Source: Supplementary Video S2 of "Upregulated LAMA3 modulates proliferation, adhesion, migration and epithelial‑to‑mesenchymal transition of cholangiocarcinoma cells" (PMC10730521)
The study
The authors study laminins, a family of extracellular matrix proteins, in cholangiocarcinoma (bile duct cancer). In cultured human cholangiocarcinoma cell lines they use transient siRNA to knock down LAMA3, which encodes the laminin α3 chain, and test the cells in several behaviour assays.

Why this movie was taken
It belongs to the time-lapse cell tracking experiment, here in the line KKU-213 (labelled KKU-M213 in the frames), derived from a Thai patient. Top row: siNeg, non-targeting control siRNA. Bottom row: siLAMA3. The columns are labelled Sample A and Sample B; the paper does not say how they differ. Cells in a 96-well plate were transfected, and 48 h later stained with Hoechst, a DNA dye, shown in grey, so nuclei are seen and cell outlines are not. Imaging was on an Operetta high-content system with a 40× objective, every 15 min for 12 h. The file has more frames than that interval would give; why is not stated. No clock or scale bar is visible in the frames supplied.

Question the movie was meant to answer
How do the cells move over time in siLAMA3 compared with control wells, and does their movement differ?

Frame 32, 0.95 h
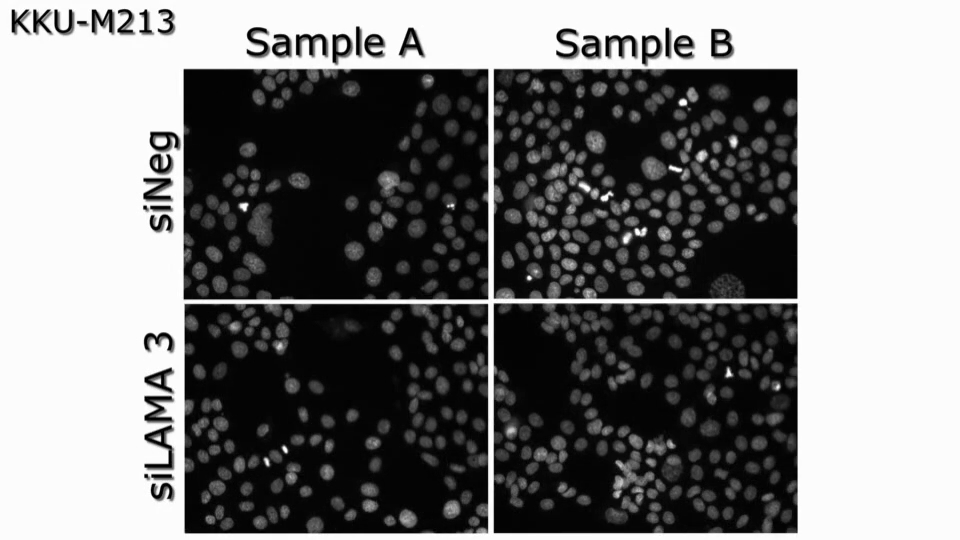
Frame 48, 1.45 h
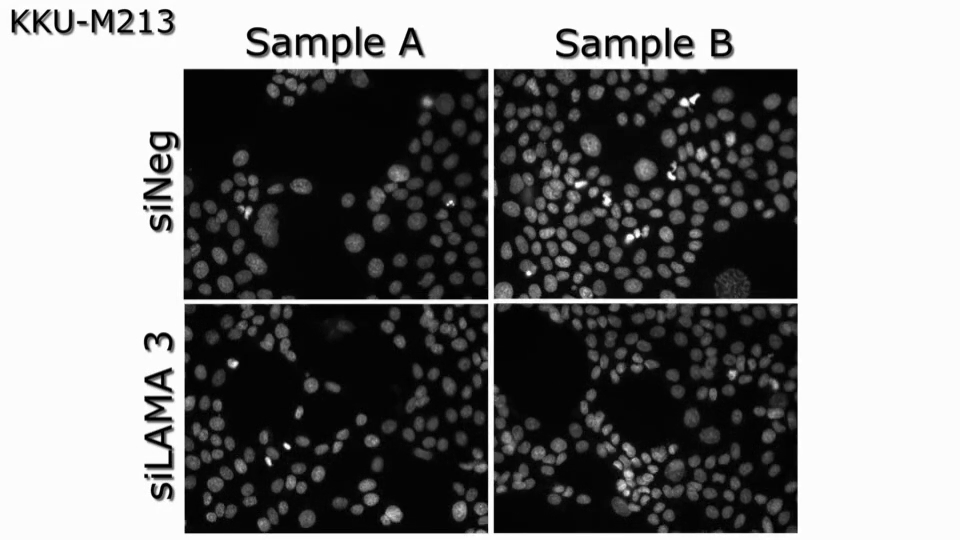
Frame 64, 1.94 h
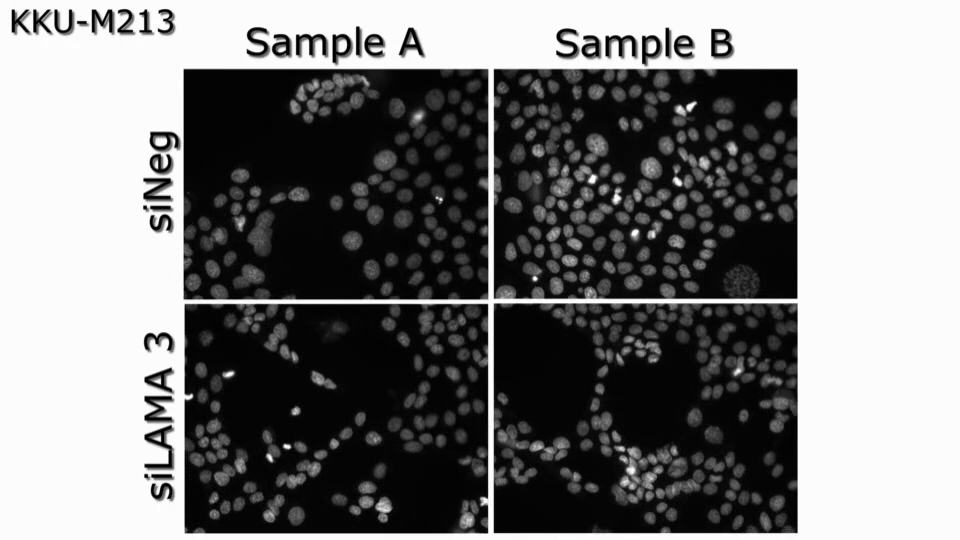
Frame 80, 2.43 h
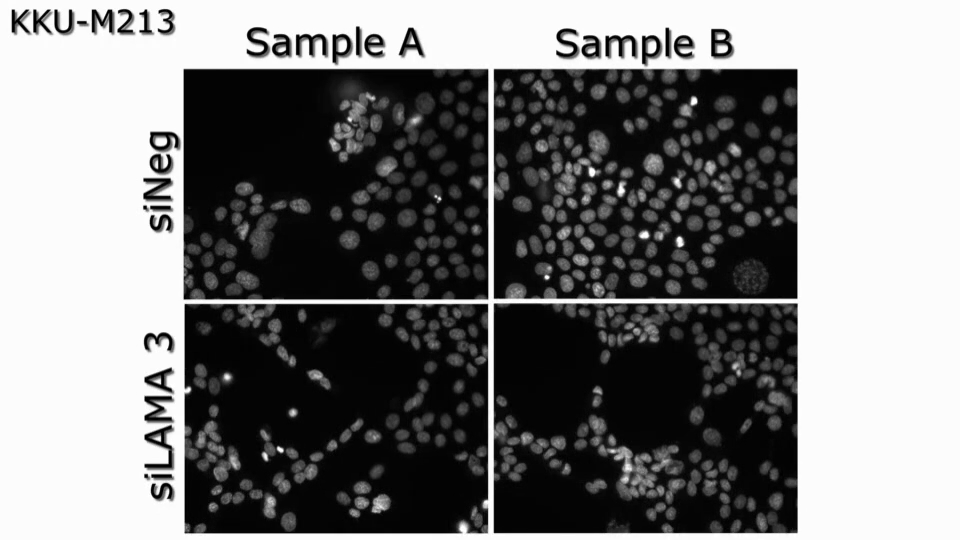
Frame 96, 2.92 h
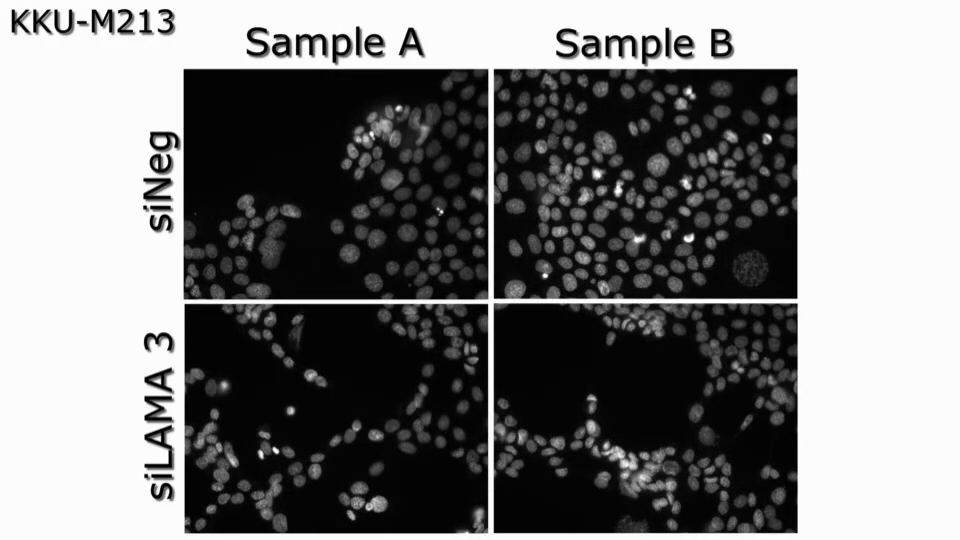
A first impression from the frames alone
An almost continuous knockdown layer opens holes, thins to a file, breaks and recoils, like a sheet dewetting. The field starts nearly closed. A patch opens along one side, a second opening appears in the interior, the nuclei between them become a single file by about 2 h, and the file loses its middle by about 2.9 h while both stumps draw back into bright piles. The openings merge and never refill. In model epithelia, dewetting occurs when cell-cell tension exceeds substrate adhesion, so this route is what weakened laminin-332 grip could produce. Control Sample A also retracts but later re-spreads, so the distinctive part is failure to re-wet. Weak grip itself is not measured.

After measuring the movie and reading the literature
Laminin-depleted cancer cell layer opens lasting holes
Within hours of the start of filming, two of two fields of bile-duct cancer cells with laminin α3 silenced opened wide holes that merged and hardly ever refilled, while an equally crowded control field stayed nearly whole.

What could not be tested comes first: these files show nuclei only, two fields per arm, without traction, tension or a laminin rescue of an existing sheet.

Laminin-332, which contains the α3 chain, is glue that epithelial cells lay down for themselves. A layer stays spread while its grip on the plate balances the pull of cells on one another.

The first reader's description holds in 2 of 2 siLAMA3 fields of KKU-213. Sample B goes from 4% open to 56% at 4 h and 75% at 12 h; Sample A, already 23% open, reaches 72%. In siNeg Sample B, with nearly as many nuclei (152 against 163), the open part stays between 7 and 18%. Compared locally at matched nuclear density, 6 of 8 covered siLAMA3 tiles are open at 4 h against 0 of 7 siNeg tiles. Ground opened in the first 4 h is recovered at 4 and 10% in knockdown, 47 and 65% in controls. Nuclei crowd at hole rims. The bridge is a single event: a file by 1.75-2.25 h, nuclei parting from 2.25 h, a thread fading by about 3 h, and unequal withdrawal of the stumps. At one image per 15 min, elastic snap and pinch-off cannot be told apart.

Dewetting is a fair description and weak grip a likely cause. The paper's other assays show weak reattachment, rescued by matrix, with cell-cell adhesion kept. Several measurements speak against a simple version. HuCCA-1 also reattaches poorly after knockdown but lacks the fast opening, and one of its control fields widens and does not refill. Control Sample A of KKU-213 pulls in a clump, so recoil is not special. Movement during opening is neither faster nor better aligned than in controls. Total Hoechst signal falls 45 and 26%, so cells are also lost from view, though the paper finds no extra apoptosis.

Opening is fastest from the first frames although knockdown had run for 48 h. That fits a weakly held layer tipped by staining, washing or light, which is inference.

The paper reports weak adhesion, slow average movement and clusters, not the failing sheet. The nearest paper opened describes contractile hole opening and active dewetting in smooth muscle sheets; an MDCK model links low friction to lasting holes. What is left as new is the time course after LAMA3 silencing, in two fields of one line: a new case of a known kind. Unstained bright-field filming with and without a mock wash and laminin coating would decide it.

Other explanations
1. Density or choice of field. For: two fields per arm; siNeg A starts sparse. Against: fields match in one pair (163 and 152 nuclei), and matched tiles open in 6 of 8 siLAMA3 against 0 of 7 siNeg at 4 h. A chance well is not excluded: about 0.15.
2. Staining, washing or light stress. For: opening is fastest in the first 3 h (15.6 and 11.1 percentage points of field per hour) without lag although knockdown had run 48 h. Against: siNeg, stated to be stained and filmed alike, does not do it; siLAMA3 A already had 23% holes at 0 h, so some opening may precede filming. As sole cause about 0.1; as trigger on a weakly held layer about 0.4. Untested: no unstained film.
3. Death or loss of cells. For: Hoechst total falls 45% and 26%. Against: rims get denser while holes open, and flow cytometry shows no extra apoptosis or necrosis. Contributing; as main cause about 0.1. Exit through field edges and detachment were not separated.
4. Slower crawling. Linking gives 10.7 and 12.4 px/h in siLAMA3 against 17.9 and 14.8 in siNeg, the direction of the paper's 10.1 against 15.6 µm/h. May explain failure to refill, not opening.
5. Off-target siRNA effect: untested; matrix rescue of reattachment argues partly against it.

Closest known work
PMC10008632 (opened), the nearest: smooth muscle sheets form a hole by contractility, retract, tear off and round up, modelled as fracture then active dewetting. Same: hole, retraction, aggregation. Differs: muscle, no laminin loss.
PMC13469578 (opened): MDCK layer model; low friction makes spontaneous holes likelier and persistent. Differs: simulation, topological defects.
PMC10730521 (source, opened): same cells and knockdown; gives weak adhesion, matrix rescue and cohesive clusters, not the failure of the sheet in time.
PMC11081864 (opened): LAMA3-variant airway cells adhere weakly, LAMA3A restores it; no sheet retraction in the passages read.
PMC11908352 (opened by word search): wetting of IRSp53-depleted MCF10 DCIS.com cells.
Classical monolayer dewetting and active wetting papers (Douezan; Pérez-González) are cited in PMC10008632 but were not read.
Left as new: the time course of a carcinoma layer opening and not refilling after LAMA3 silencing, in 2 fields of one line. Not found in ten searches of open papers.

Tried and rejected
Nuclear gap taken as the moment of breaking: rejected, a thinning thread remained.
Drift, focus, saturation, repeated frames as cause: rejected.
Growth law for the interior hole: not usable, search window capped near 45 px and holes merge.
Faster movement in siLAMA3 during opening: not seen; B 16.3, A 14.6 px/h against siNeg 17.6-20.4 px/h in the first 2 h, linking not checked by hand.
More coordinated movement in siLAMA3: not seen; neighbour alignment 0.42-0.46 against 0.62-0.66 in siNeg over the first 2 h.
HuCCA-1 as a repeat: rejected; covered tiles open in siLAMA3 3 of 6 and siNeg 1 of 2 at 4 h, too few controls.
Recoil and failure to refill as unique to knockdown in general: rejected; KKU-213 siNeg A pulls in a clump, HuCCA-1 siNeg A does not refill.

